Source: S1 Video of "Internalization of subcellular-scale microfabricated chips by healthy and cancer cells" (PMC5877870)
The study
The authors make micron-scale silicon-based chips ("tags"), test structures for future wireless sensors, add them to cultured cancer cells and normal fibroblasts, and follow how cells and tags behave together. The tags do not resonate and were given no lipofection or special surface functionalization.

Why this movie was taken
It is one of the bright field time-lapses of mouse melanoma cells (B16-F10) cultured with tags. The tag here is 9 µm × 15 µm and about 1.5 µm thick: two stacked aluminium spiral coils encased in silicon oxide. Tags suspended in PBS were added soon after the cells were placed in a glass-bottomed chambered slide, at about 1 tag per 5 cells, and kept at 37°C and 5% CO2. Single panel, greyscale, no fluorescent marker, imaged on a Nikon scanning disk confocal microscope. Cultures were imaged for several hours; the frame interval and exact duration of this movie are not given, and the two frames seen show no clock or scale bar.

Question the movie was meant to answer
How do the melanoma cells and the tag interact over time, and where is the tag relative to the cells?

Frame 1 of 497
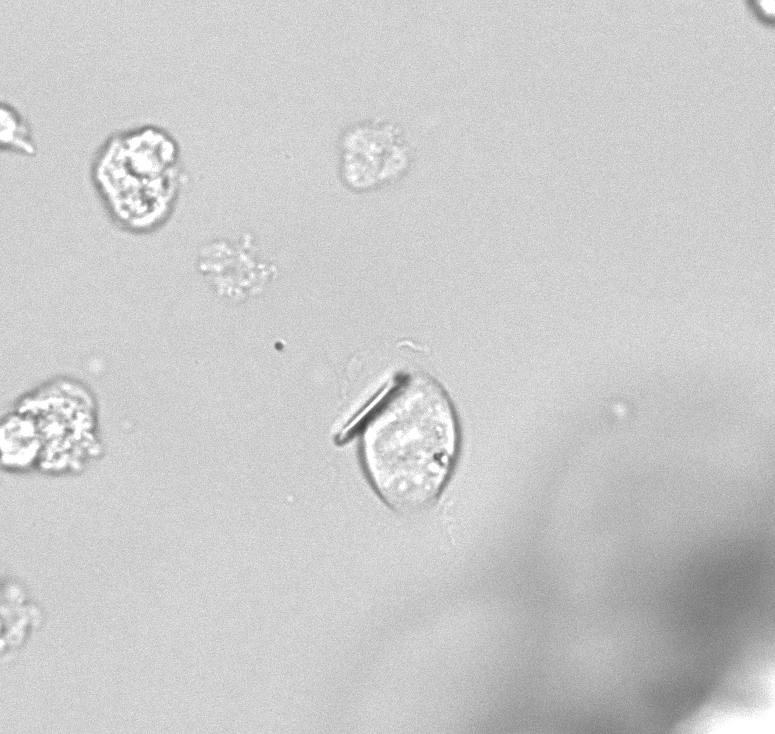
The system is a B16-F10 melanoma cell meeting an object about two-thirds as long as its own body. These cells settle, attach through integrins, then spread and crawl by pushing out actin-rich lamellae while actomyosin pulls the rear along. The same machinery could let a cell hold, drag or engulf a tag. In other cells, large particles are taken up by actin-driven membrane wrapping, as in phagocytosis or macropinocytosis, and cells that are not professional phagocytes can do it: HeLa cells internalize micron-scale metal chips [PMC8446022]. Here the tag carries no lipofection agent or special surface coating, so the test is what the cell does unaided.

At the start, one cell already has a tag against its flank. The tag stands nearly edge-on, so it appears as a thin bar, with one end near the cell's tip and the other projecting beyond the thick cell body. That body does not enclose it, but a faint, thin membrane fringe around the tag and tip suggests an early lamella, which may already touch or partly cover it. Bright field cannot settle this. The cell is smooth-edged and oval, with wispy processes at both ends, so it is probably attached and only partly spread. Several neighbours are rounded and granular, and the palest, ragged ones are probably dying cells or remnants, although defocus could contribute.

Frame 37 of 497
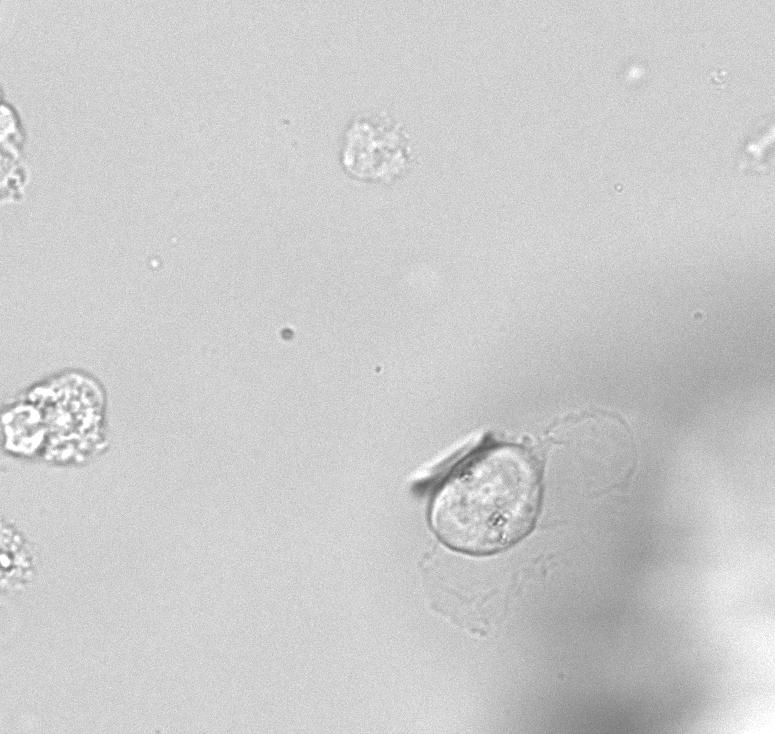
The melanoma cell is now crawling and carrying the tag as cargo on its surface. It advances by roughly one tag length, while a small particle and a granular neighbour stay nearly in place, so stage drift cannot explain the movement. Broad, thin, ruffled lamellae spread mainly from the side away from the tag. They shift from one sector to another, and the current frame shows two separate lobes. The body first stretches after these sheets with the tag hardly moving. It then shortens and rounds up, and most of the tag's travel comes with that shortening. Actin polymerization probably drives the sheets, with new adhesions and actomyosin contraction hauling the tag-bearing rear in.

The tag keeps its place on the trailing flank, tilting to expose its coil face and then returning almost edge-on. That suggests a firm but pivoting attachment, perhaps through adsorbed serum proteins or a thin membrane fold. Part still projects beyond the body, so these frames show towing without clear engulfment.

A rounded granular neighbour and a pale, ragged one drift out of view without visible lamellae, suggesting they were loose and carried by the medium.

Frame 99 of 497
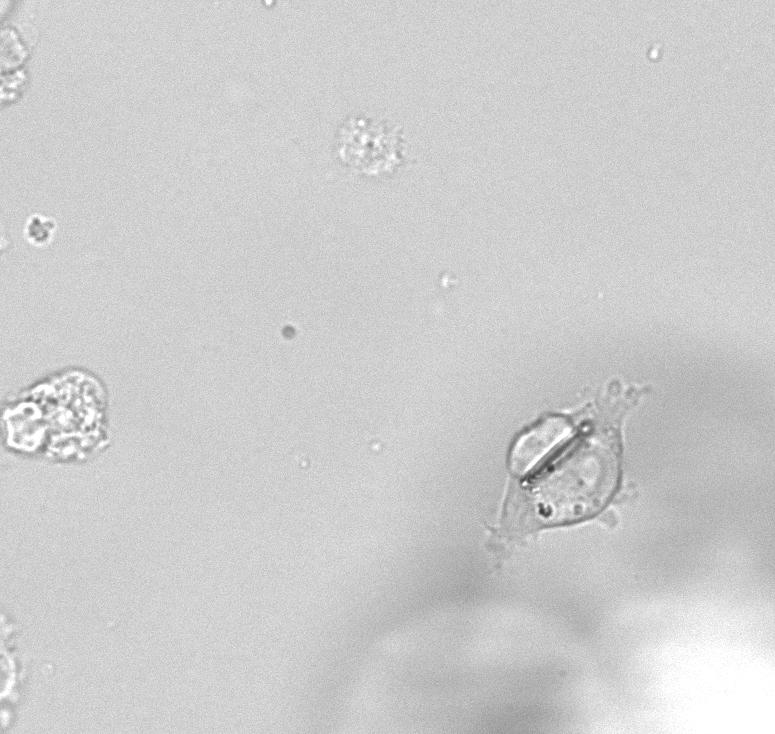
The melanoma cell now appears to be wrapping the tag, moving from towing towards possible uptake. The tag first turns edge-on and settles flush against the flank, still forming the cell's outer boundary there. A thin, uneven rim of cell material then appears on its far side and swells into a smooth, rounded lobe, so the tag ends up between lobe and main body, within the cell's outline. The tag has also travelled farther than the cell body, which fits inward movement.

Actin-driven membrane probably extended around the tag, and the lobe could be cytoplasm, a pressure-driven bleb or a fluid-filled pocket. The cell could instead have spread beneath a tag still on its upper surface; bright field cannot show whether membrane has sealed around it.

Meanwhile, the broad lamellae give way to drawn-out, blebby processes at opposite ends, suggesting more localized adhesions under tension. Dark granules near the tag and lower margin may be melanosomes or other vesicles.

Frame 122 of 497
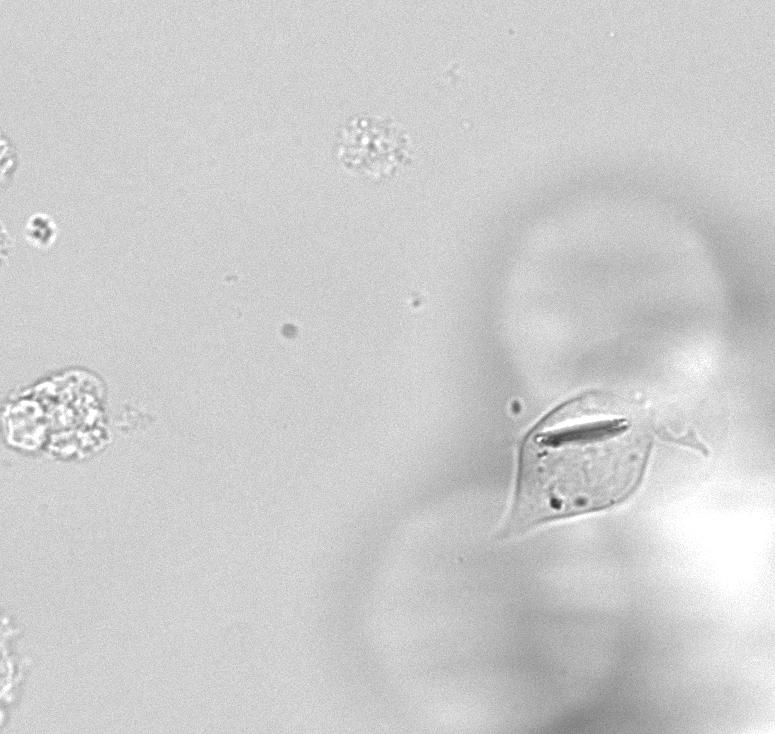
The melanoma cell now holds the tag well inside its outline, and the tag moves with the cell's interior. The lobe beyond the tag loses its notched border and merges into one smooth cell contour, with faintly granular material on both sides of the tag. That favours cytoplasm spreading around the tag over a transient bleb or an isolated fluid pocket, although a tag resting on the upper surface remains possible.

The tag turns gradually by about 30 degrees while the cell's tapered lower end and the dark granules at the lower margin keep roughly their positions. It is therefore turning relative to the cell, probably pushed by actomyosin-driven cortical and cytoplasmic flow and by the neighbouring nucleus.

The cell also reshapes its adhesions: the blebby fringe at the lower end shrinks to a smooth taper, while the opposite end fans out a ragged lamella that narrows into a thin process. It stays motile, with no sign that the tag is harming it.

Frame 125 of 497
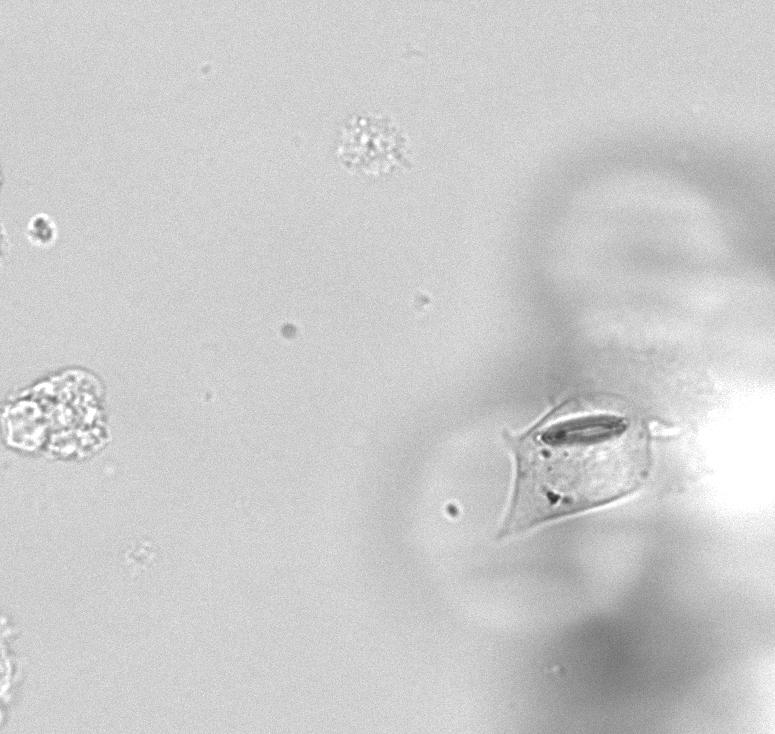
The melanoma cell keeps the tag in place but rolls it about its long axis. The tag starts almost edge-on and within a few frames shows part of its coil face, while its centre and long axis barely shift and cell material still borders both sides. It is therefore held without being locked rigidly. Cortical tension, cytoplasmic flow or pressure from the nucleus could supply the torque. The roll fits a tag in a loose membrane pocket, but also one pivoting on the upper surface, so it does not prove uptake.

Meanwhile the cell withdraws the thin process beyond the tag's far end, which shortens and thickens into a stub, probably as its adhesions release and actomyosin pulls it in. Small spikes appear at the opposite shoulder, and concave edges between corners suggest tension between adhesions. The tapered lower end stays anchored, while the dark granules beside it move closer together, showing that the cytoplasm is still active.

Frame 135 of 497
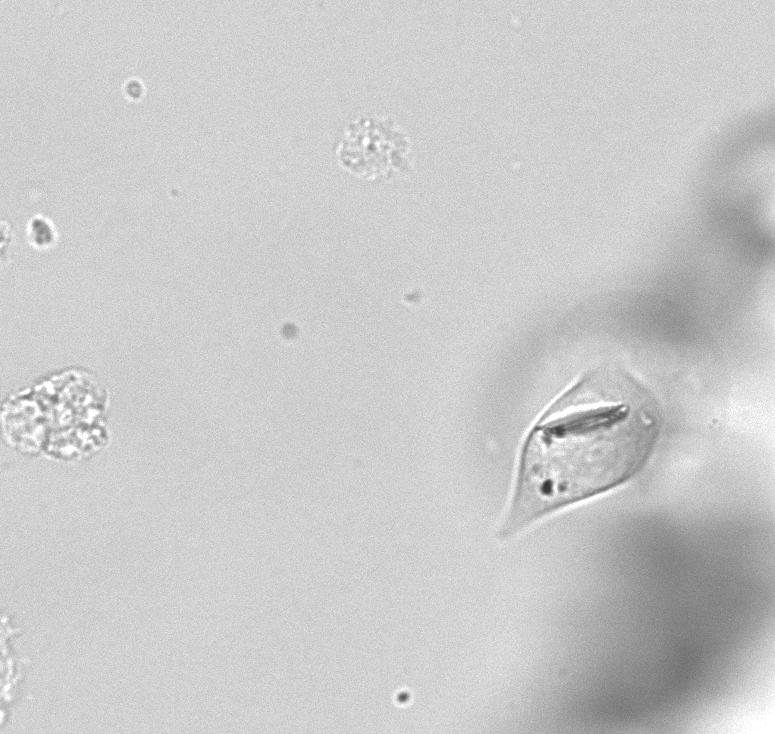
The melanoma cell is repolarizing from a many-cornered shape into a tapered, almost spindle-like form, with the tag still well inside its outline. The rounded margin beyond the tag pushes outward and becomes a broad point, while faint, thin membrane fans ahead of it, probably an actin-driven lamella. The shoulder spikes disappear and that flank straightens, consistent with adhesion release and cortical tension along the new long axis. The opposite tip becomes briefly frilled and blebby, then smooths into a taper without advancing.

The tag quickly rolls back nearly edge-on and then stays there, so its earlier roll was reversible. It barely travels as the front extends, suggesting that it sits with the slower-moving cell interior. A rounded outline beside it is probably the nucleus, which may limit its space. The withdrawn process becomes a small bright bead, later bordered by the widening cell margin, perhaps a folded ruffle or vesicle. Growing cell area beyond the tag fits uptake, but also spreading beneath it.

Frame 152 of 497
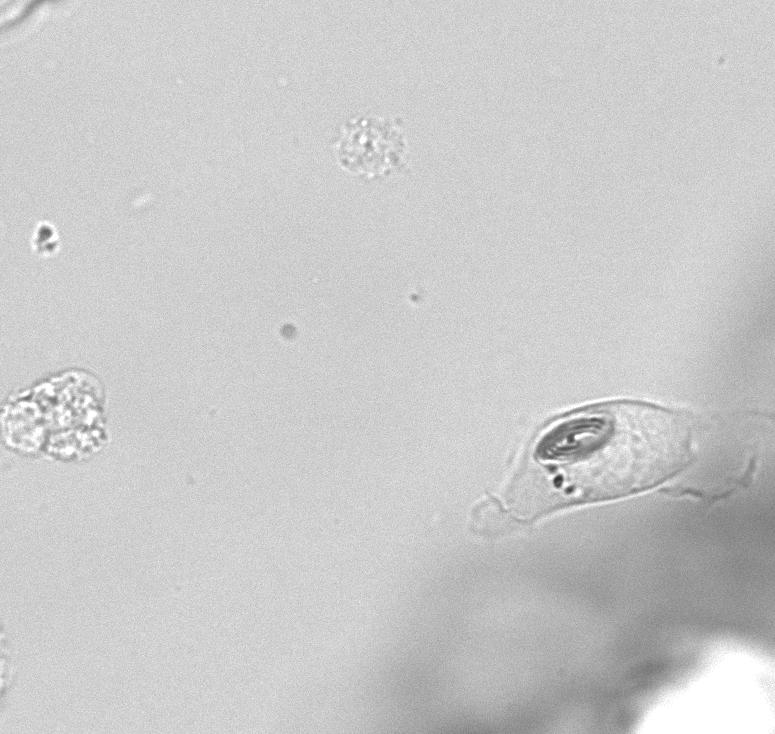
The melanoma cell turns its front away from the tag and crawls lengthwise, leaving the tag in its rear half. The broad point noted earlier was not a lasting front: it withdraws into a rounded margin, while a thin lamella sweeps round to the side beyond the pale, rounded region that is probably the nucleus. Ruffles mark this sheet's edge, fitting actin-driven protrusion, and the cell body lengthens in behind it.

The tag rolls from edge-on to an oblique view, exposing its coils, most quickly as the point withdraws and then more gradually. The body's fainter, softer margins suggest that it is flattening, which could tip the tag over. The tag shifts only slightly and stays within the outline as the margin draws back toward it, fitting uptake, though a tag on the upper surface could do the same.

Most dark granules gather beside the tag, but one lies across its exposed face and creeps along it. Cytoplasm therefore runs above or below the tag, not just beside it, which either reading allows. Late on, the tapered rear end puts out a thin, rounded lobe, either a small lamella or a bleb, so the cell is not firmly polarized.

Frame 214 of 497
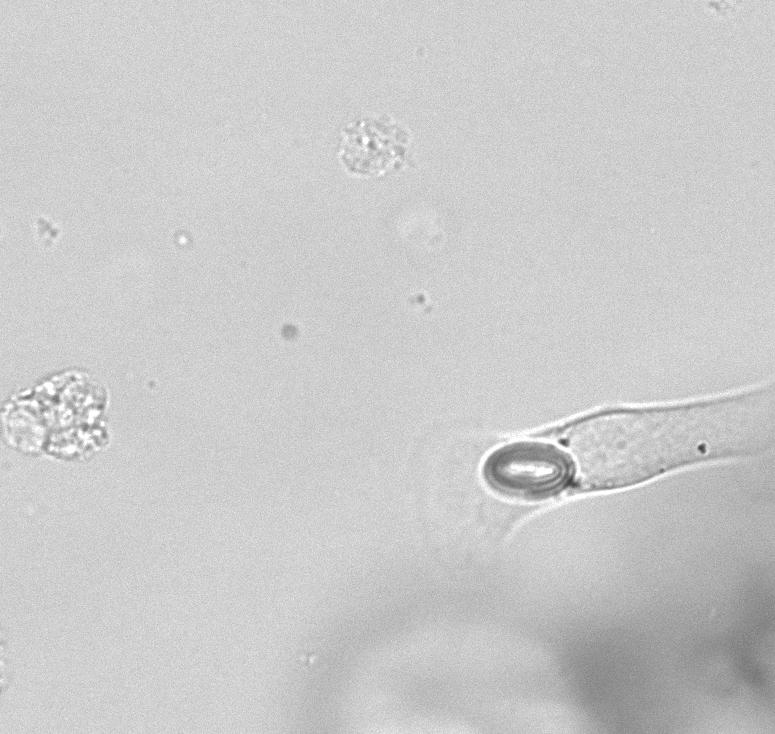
The melanoma cell stretches into a long, polarized shape and leaves the tag at its rear. The lamella noted earlier first withdraws to a rounded margin, so that lengthwise advance was interrupted. Ruffles then spread from the adjacent side, and in the second half the cell elongates quickly until its front leaves view. New actin-driven protrusion is probably pulling against old rear adhesions, where a faint, thin sheet stays spread behind the tag.

The tag shifts rearward by roughly half its length, turns toward the cell's long axis and shows more of its coil face. The flattening, narrowing body may be tipping it and pressing it back, with the probable nucleus lying ahead of it.

Dark granules flank the tag's front end, and one gets there by slipping off the tag's face, so cytoplasm still flows over or under the tag. A separate refractile vesicle appears beyond the nucleus and moves forward. It looks bright or dark as focus changes, so it need not be pigmented. The tag's rear end reaches beyond the thick body, over the thin sheet. This weakens the case for deep enclosure, although a tight membrane covering would be invisible here.

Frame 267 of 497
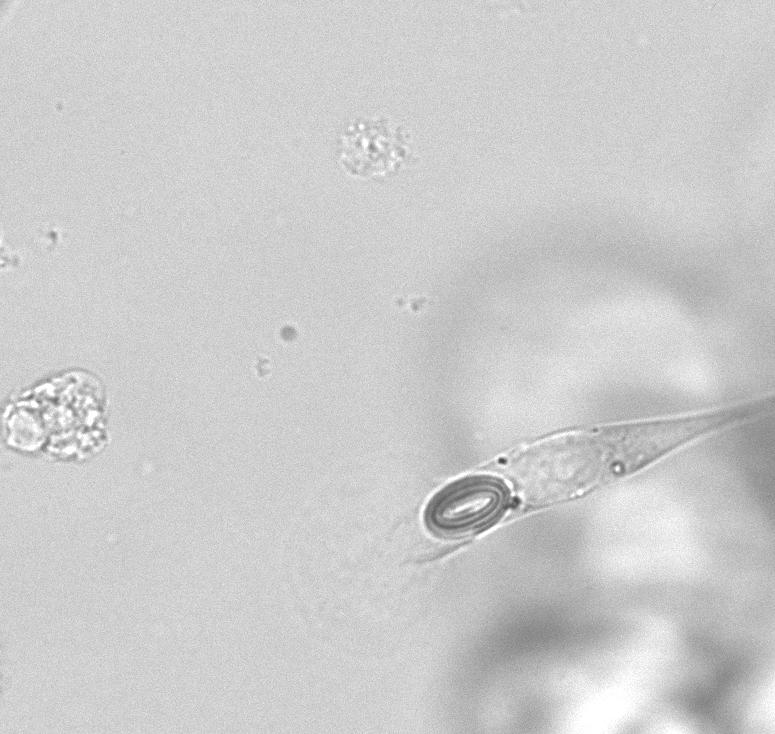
The melanoma cell has reversed its polarity, so the tag now rides between its new front and its nucleus. The faint sheet beyond the tag, which I read as held by old rear adhesions, spreads into a broad, finely textured lamella, probably through actin polymerization and new adhesions. The opposite process narrows into a tail, most clearly toward the end. The tag and body barely move while the sheet spreads, then advance together by most of a tag length, as expected if traction builds before actomyosin retracts the tail.

The pale oval beside the tag, with a rounded body inside it that is probably a nucleolus, supports its identification as the nucleus. It keeps nearly the same distance from the tag, which also turns along the new cell axis with its coil face still exposed. The two are thus carried as one unit. A dark granule stays against the tag's nucleus-facing end and travels with them, while the refractile vesicle shifts more freely around the nucleus. Cell margins continue past both flanks of the tag, fitting enclosure or a tag seated firmly on top.

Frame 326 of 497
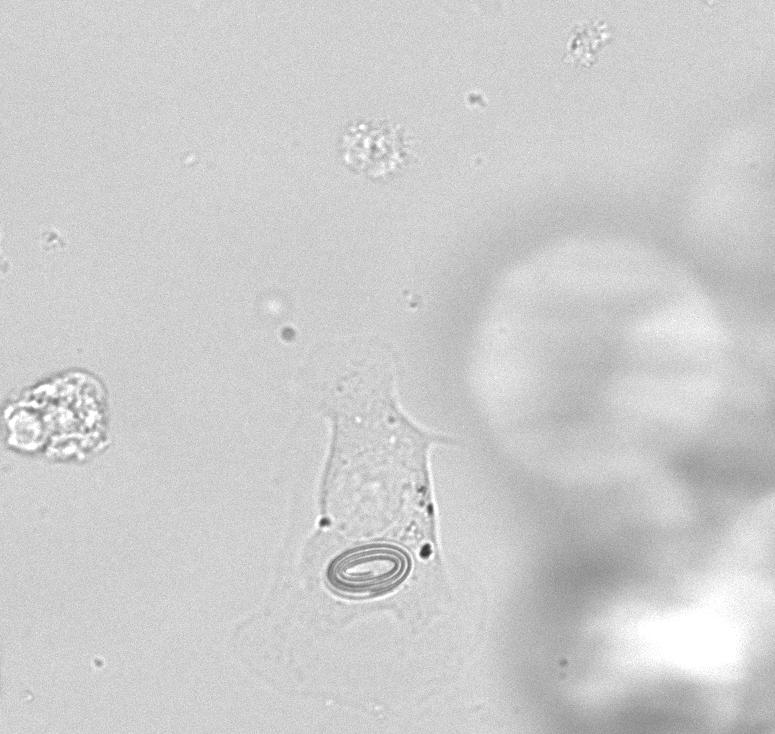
The melanoma cell completes the tail retraction begun earlier, then turns and flattens with the tag still between its nucleus and a broad lamella. The tail thins under tension, then comes free: its end returns as a rounded bulb, shrinks to a thin stub and is absorbed into the body. This suggests adhesion failure followed by elastic recoil and actomyosin contraction. The cell becomes triangular, then lengthens roughly at right angles to its old axis as a second, narrower lamella spreads beyond the nucleus, so two protrusions now compete.

The tag travels just over one tag length. It rotates one way as the tail retracts, then back, ending crosswise to the new axis with its coils openly exposed. The nucleus swings around beside it, so their earlier rigid-looking coupling is flexible. Dark granules now flank the tag-nucleus region, probably redistributed by cytoplasmic flow and transport.

Thin cell material extends well beyond the tag, strengthening the case that it lies within the cell's footprint, but not proving internalization. Vigorous reshaping shows no obvious impairment of motility.

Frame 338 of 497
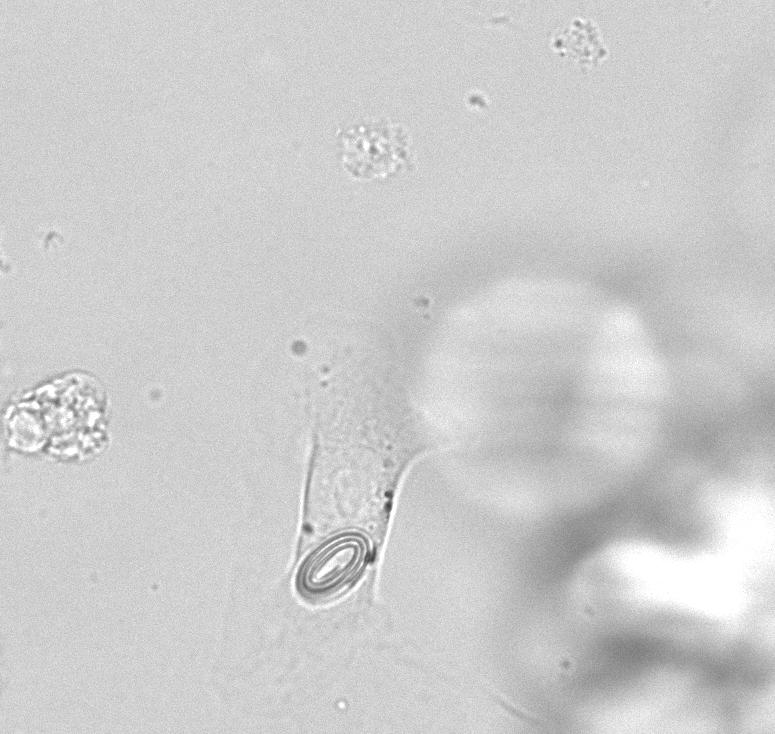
The melanoma cell gives up one side of the broad lamella beyond the tag and is pulled into a narrow, taut column. A ruffled fold first sweeps inward across the sheet, and the adjoining corner shrinks to a small spike and disappears. Local adhesion release followed by actomyosin contraction would explain this. Thin, textured material then fans out again beyond the tag, so protrusion resumes there while the sheet beyond the nucleus persists. At that sheet's edge, a particle that had lain still on the glass starts to move with the cell, a sign of fresh surface capture.

The tag hardly turns until the corner collapses; it then swings by about 30 degrees and shifts roughly half its length toward the opposite flank. The nucleus shifts the same way. A dark granule slips across the end of the tag's face and back out against its tip, so cytoplasm overlaps that end. One end of the tag now reaches the body margin, which seems to bend around it. This fits membrane stretched over the tag, but also a tag held on the upper surface.

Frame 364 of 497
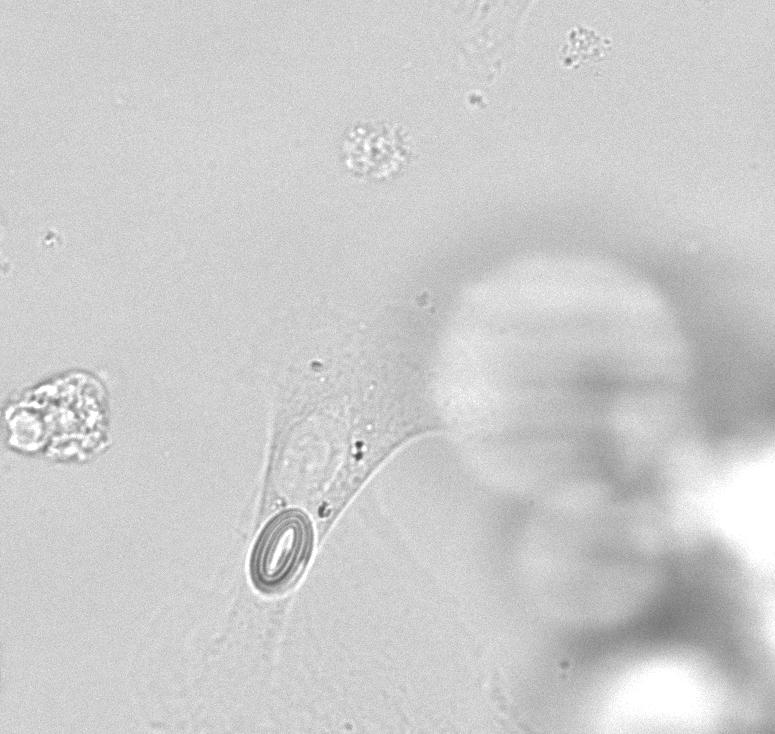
The melanoma cell is redistributing its tension and settling into a wedge, with the tag lodged in the neck between the nucleus-bearing body and the thin sheet beyond. The former column broadens on the nuclear side as its lamella spreads. This sheet carries the newly captured particle inward by about a third of a tag length, which fits rearward actin flow beneath a surface attachment. The tag could have been gathered early on in the same way. One flank draws into a long concave arc from the tag to an attachment hidden beneath the out-of-focus object. Such an arc fits cortical actomyosin tension between separated adhesions.

The tag turns quickly toward the cell's long axis at first, then holds that heading while the body shifts sideways, carrying it about half a tag length. The narrowing neck probably aligned it. Both margins now converge on the tag, which spans nearly the whole neck. That fits a tight membrane covering or firm seating on top.

The nucleus, with its nucleoli, becomes clearer, suggesting a flatter cell. Dark granules slide along the flank and then move inward beside it. The sheet beyond narrows and folds briefly, while a second cell's ruffled lamella enters from farther away.

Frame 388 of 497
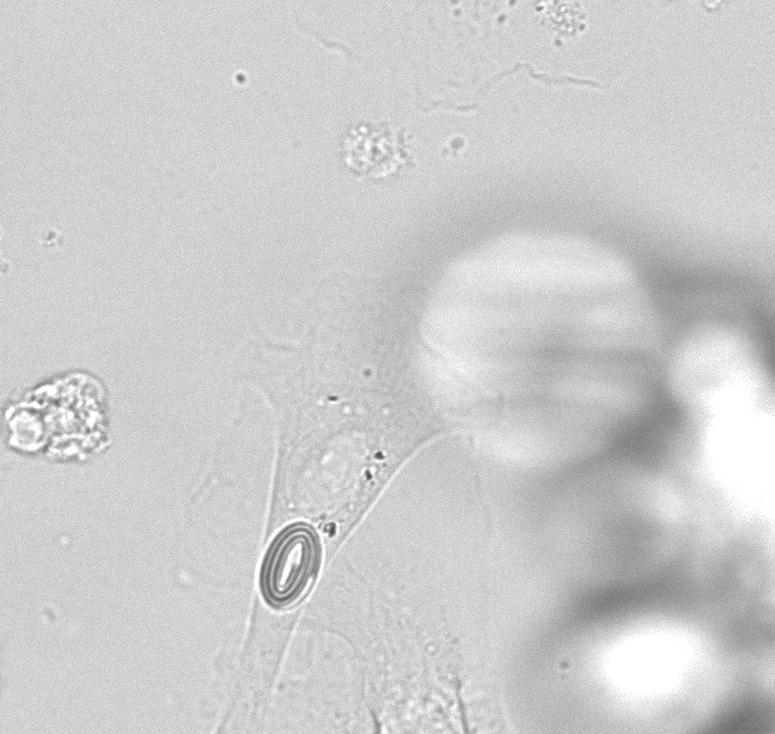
The melanoma cell shifts its protrusion toward the nuclear side and leaves the tag at the head of a narrowing, taut stalk. The sheet beyond the tag folds and then draws into a smooth-sided process, probably under rear adhesion and actomyosin tension. Meanwhile a thin, arc-edged lamella spreads from the flank beside the tag and ruffles appear beyond the nucleus, fitting renewed actin polymerization. The body has not yet followed: tag and nucleus slip back together by about a quarter of a tag length, away from the new front. The tag turns little and still fills the neck, with a dark granule against its end, so it stays coupled to the cell without settling whether it is enclosed. The captured particle goes the same way and ends close ahead of the nucleus.

Other cells now crowd in. A granular one, with folds and thin membrane, approaches the stalk beyond the tag, and its edges probably overlap or touch the stalk. Another spreads a broad ruffled lamella past a ragged remnant, which then moves back toward that cell. This too suggests surface attachment and rearward actin flow.

